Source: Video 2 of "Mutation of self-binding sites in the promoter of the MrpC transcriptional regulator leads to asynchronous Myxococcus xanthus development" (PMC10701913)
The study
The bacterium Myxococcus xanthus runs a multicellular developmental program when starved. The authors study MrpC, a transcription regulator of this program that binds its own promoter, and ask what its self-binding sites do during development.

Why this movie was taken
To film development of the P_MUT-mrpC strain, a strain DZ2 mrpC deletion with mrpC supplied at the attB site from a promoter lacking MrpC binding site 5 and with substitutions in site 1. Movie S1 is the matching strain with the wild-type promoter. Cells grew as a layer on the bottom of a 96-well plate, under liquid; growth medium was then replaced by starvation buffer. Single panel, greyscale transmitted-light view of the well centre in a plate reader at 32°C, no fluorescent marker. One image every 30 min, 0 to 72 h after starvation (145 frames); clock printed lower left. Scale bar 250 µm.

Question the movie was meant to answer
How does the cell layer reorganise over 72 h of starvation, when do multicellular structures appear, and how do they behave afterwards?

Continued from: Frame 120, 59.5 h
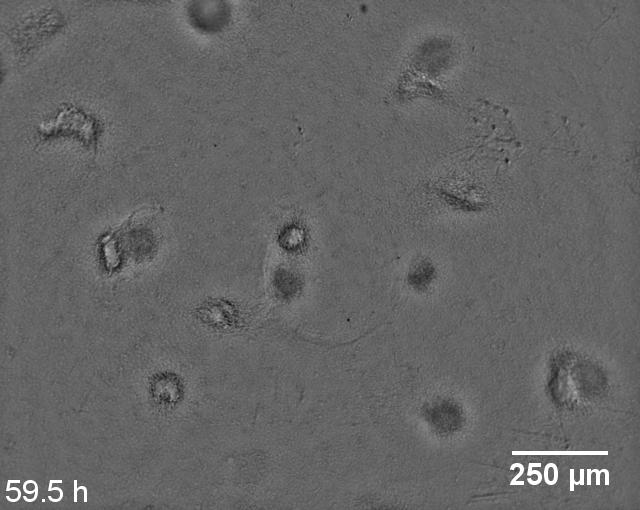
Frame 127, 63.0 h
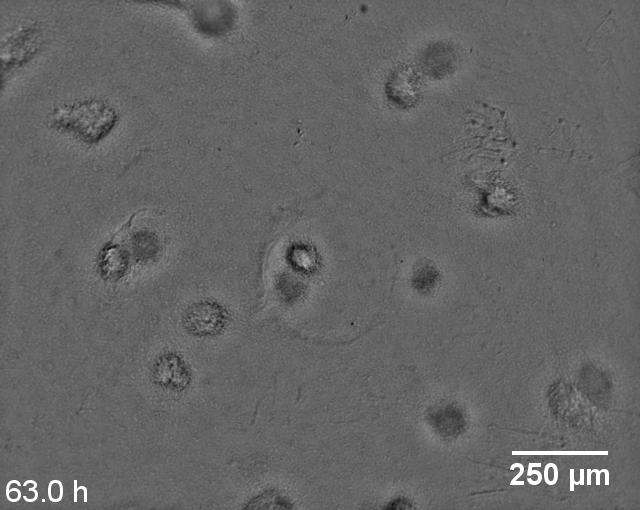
The travelling groups keep pulsing between loose and compact states rather than settling as mounds. The upper group at the central mound loses its bright centre by 60 h, elongates by 61 h, is a dark-rimmed dome at 61.5 h, stretches at 62.5 h and is again a dome at 63 h, so the rhythm stays near 1.5-2 h. Most other groups follow the same sequence. The one beside the lower thicker-side mound runs about half an hour ahead: it is tight at 61 and 62.5 h and grainy at 63 h, so focus or one field-wide trigger cannot explain everything. Motile cells probably alternate between spreading and repacking through coordinated movements; with about three images per cycle the true rhythm could be faster.

The groups also travel: two near the lower border approach from about 240 to 165 µm centre to centre, and two more enter across that border. The cores stay unchanged, consistent with immobilised, perhaps sporulating cells, with no visible exchange.

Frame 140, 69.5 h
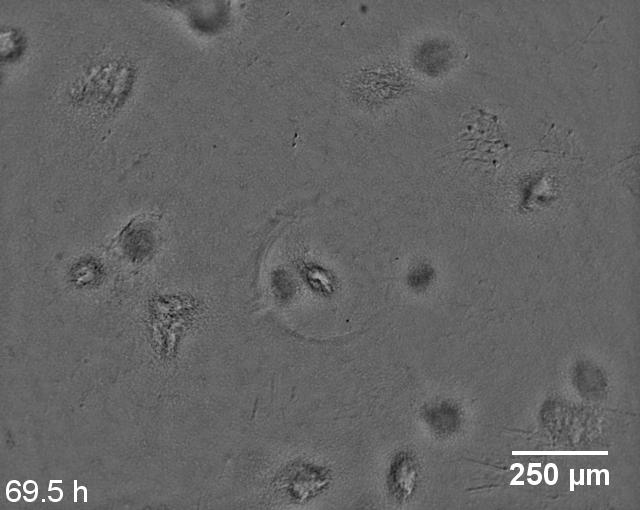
The travelling groups keep pulsing, yet make little ground. Most are loose at 64, 65.5, 67.5 and 69 h and compact with dark rims at 64.5, 66 to 66.5, 68 and 69.5 h, so the rhythm of about 1.5-2 h continues. The group beside the lower thicker-side mound again runs about half an hour ahead, tight at 67.5 and 69 h and grainy at 69.5 h. A constant lead with a shared period suggests coupled groups or a common cue met at slightly different stages, rather than chance agreement.

The two groups that were approaching below the thinner-side mound touch whenever they stretch, first at 64 h, draw apart as they compact at 64.5 h, and stay joined from 66 h, forming one wedge about 170 µm long by 69.5 h. Cohesive motile cells can thus rejoin, although mixing is unresolved.

Meanwhile the group at the thinner-side mound moves some 70 µm off, leaving its core intact, which supports contact without absorption. The central group slides around its core. Net travel, mostly 50-125 µm in 6.5 h, is slower than earlier, perhaps because pulses cancel progress or energy is dwindling. The cores remain fixed.

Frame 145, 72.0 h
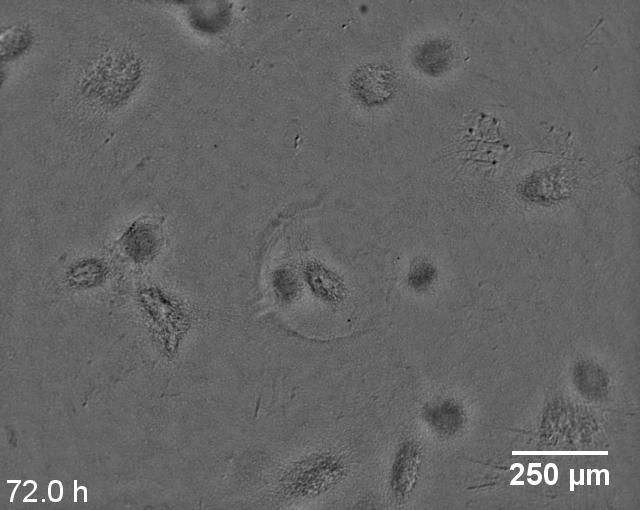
The travelling groups end the movie still pulsing, so their cells have not settled into stable mounds by 72 h. The central group, about 110 µm long at 69.5 h, stretches to roughly 180 µm by 70.5 to 71 h, repacks into a dark-rimmed dome at 71.5 h and is loosening again at 72 h. Several others follow it, making this cycle about 2 h, a little longer than most before it; half-hour sampling leaves the exact period uncertain. The group near the upper mound instead compacts at 70 h, so the phase is only partly shared.

The fused wedge spreads into three arms at 71 h, then draws in as one body by 71.5 h, suggesting that contacts and matrix now couple its cells mechanically. Coordinated movements of many cells probably drive the pulses.

The cores stay fixed, consistent with immobilised, perhaps sporulating cells. This strain thus aggregates at about 21 h, then splits into lasting cores and motile groups. In the matching wild-type-promoter movie mounds start about 2 h later and no travelling groups appear by 72 h, so altered MrpC self-binding is a plausible cause of the split, though one field of each strain cannot prove it.

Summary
Starving *Myxococcus xanthus* cells stop growing, exchange signals and, in other work, build up MrpC and FruA until they gather into mounds where some sporulate. Here the cells kept a flat mat until about 20 h, then formed roughly ten mounds almost together at 21 to 22.5 h. They packed these into smooth, probably domed aggregates 100-120 µm across by 27 h. A small aggregate dispersed by 26 h, and two larger ones near the lower border came apart between 28 and 31 h.

From about 31 h the standing mounds lost their bright centres but remained as compact, fixed cores, probably of immobilised or sporulating cells. From 35 to 37 h, cells left at least two mounds as cohesive, granular groups, one of them an advancing crescent, and other groups entered across the borders. These groups split, travelled and sometimes rejoined. From about 51 h they pulsed between loose and compact states roughly every 1.6 h, coming largely into step from 56 h and continuing to 72 h. Contacts, matrix and coordinated cell movements probably hold and drive them.

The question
The movie answers the descriptive question clearly for this field. The mat shows no new mounds through 18 h; aggregation begins at 21 h and the mounds are compact by 25 to 27 h. Seven of the nine larger mounds present at 25 h keep their places to 72 h as cores, while two disperse (28 to 31 h). Motile groups emerge from 36 h and are still moving at 72 h, so the population never becomes wholly stationary.

The matching wild-type-promoter movie (S1) gives a first comparison. Its mounds start at about 23 h and are compact by about 28 h; two fade between about 30 and 36 h, so dispersal of some mounds is not special to the altered promoter. The rest darken into fixed cores, and no travelling groups appear by 72 h. Earlier onset and travelling groups therefore go with the altered MrpC sites, but this is one field of each strain, and neither MrpC nor spores are visible.

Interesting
1. Cells split into fixed cores and travelling groups here but not in the wild-type movie. Divergent cell fates would explain this, perhaps through uneven MrpC levels. The split is clear; the cause is a guess, and many groups originate out of view. Test: label a few cells, combine an *mrpC* reporter with a spore marker, and film replicate wells of both strains.

2. Travelling groups pulse about every 1.6 h, and groups hundreds of micrometres apart fall into step after 56 h while the cores stay constant. Single cells reverse about every 8 min in other work (PMC3459850), so this is a slower, collective rhythm. I am sure of the pulsing and the synchrony; with about three images per cycle, a faster true rhythm is possible. Test: image every minute with tracked cells, then use reversal (*frz*) and motility mutants.

3. The group beside the lower thicker-side mound shares the period but peaks about half an hour before most others from 61 h on. A common cue, such as a small change in temperature or oxygen, should act on all groups at once, whereas coupling through the mat could give a lead. Confidence is moderate, since half an hour is one image. Test: map pulse timing across the whole well, and cut the mat between groups to see whether they drift out of step.

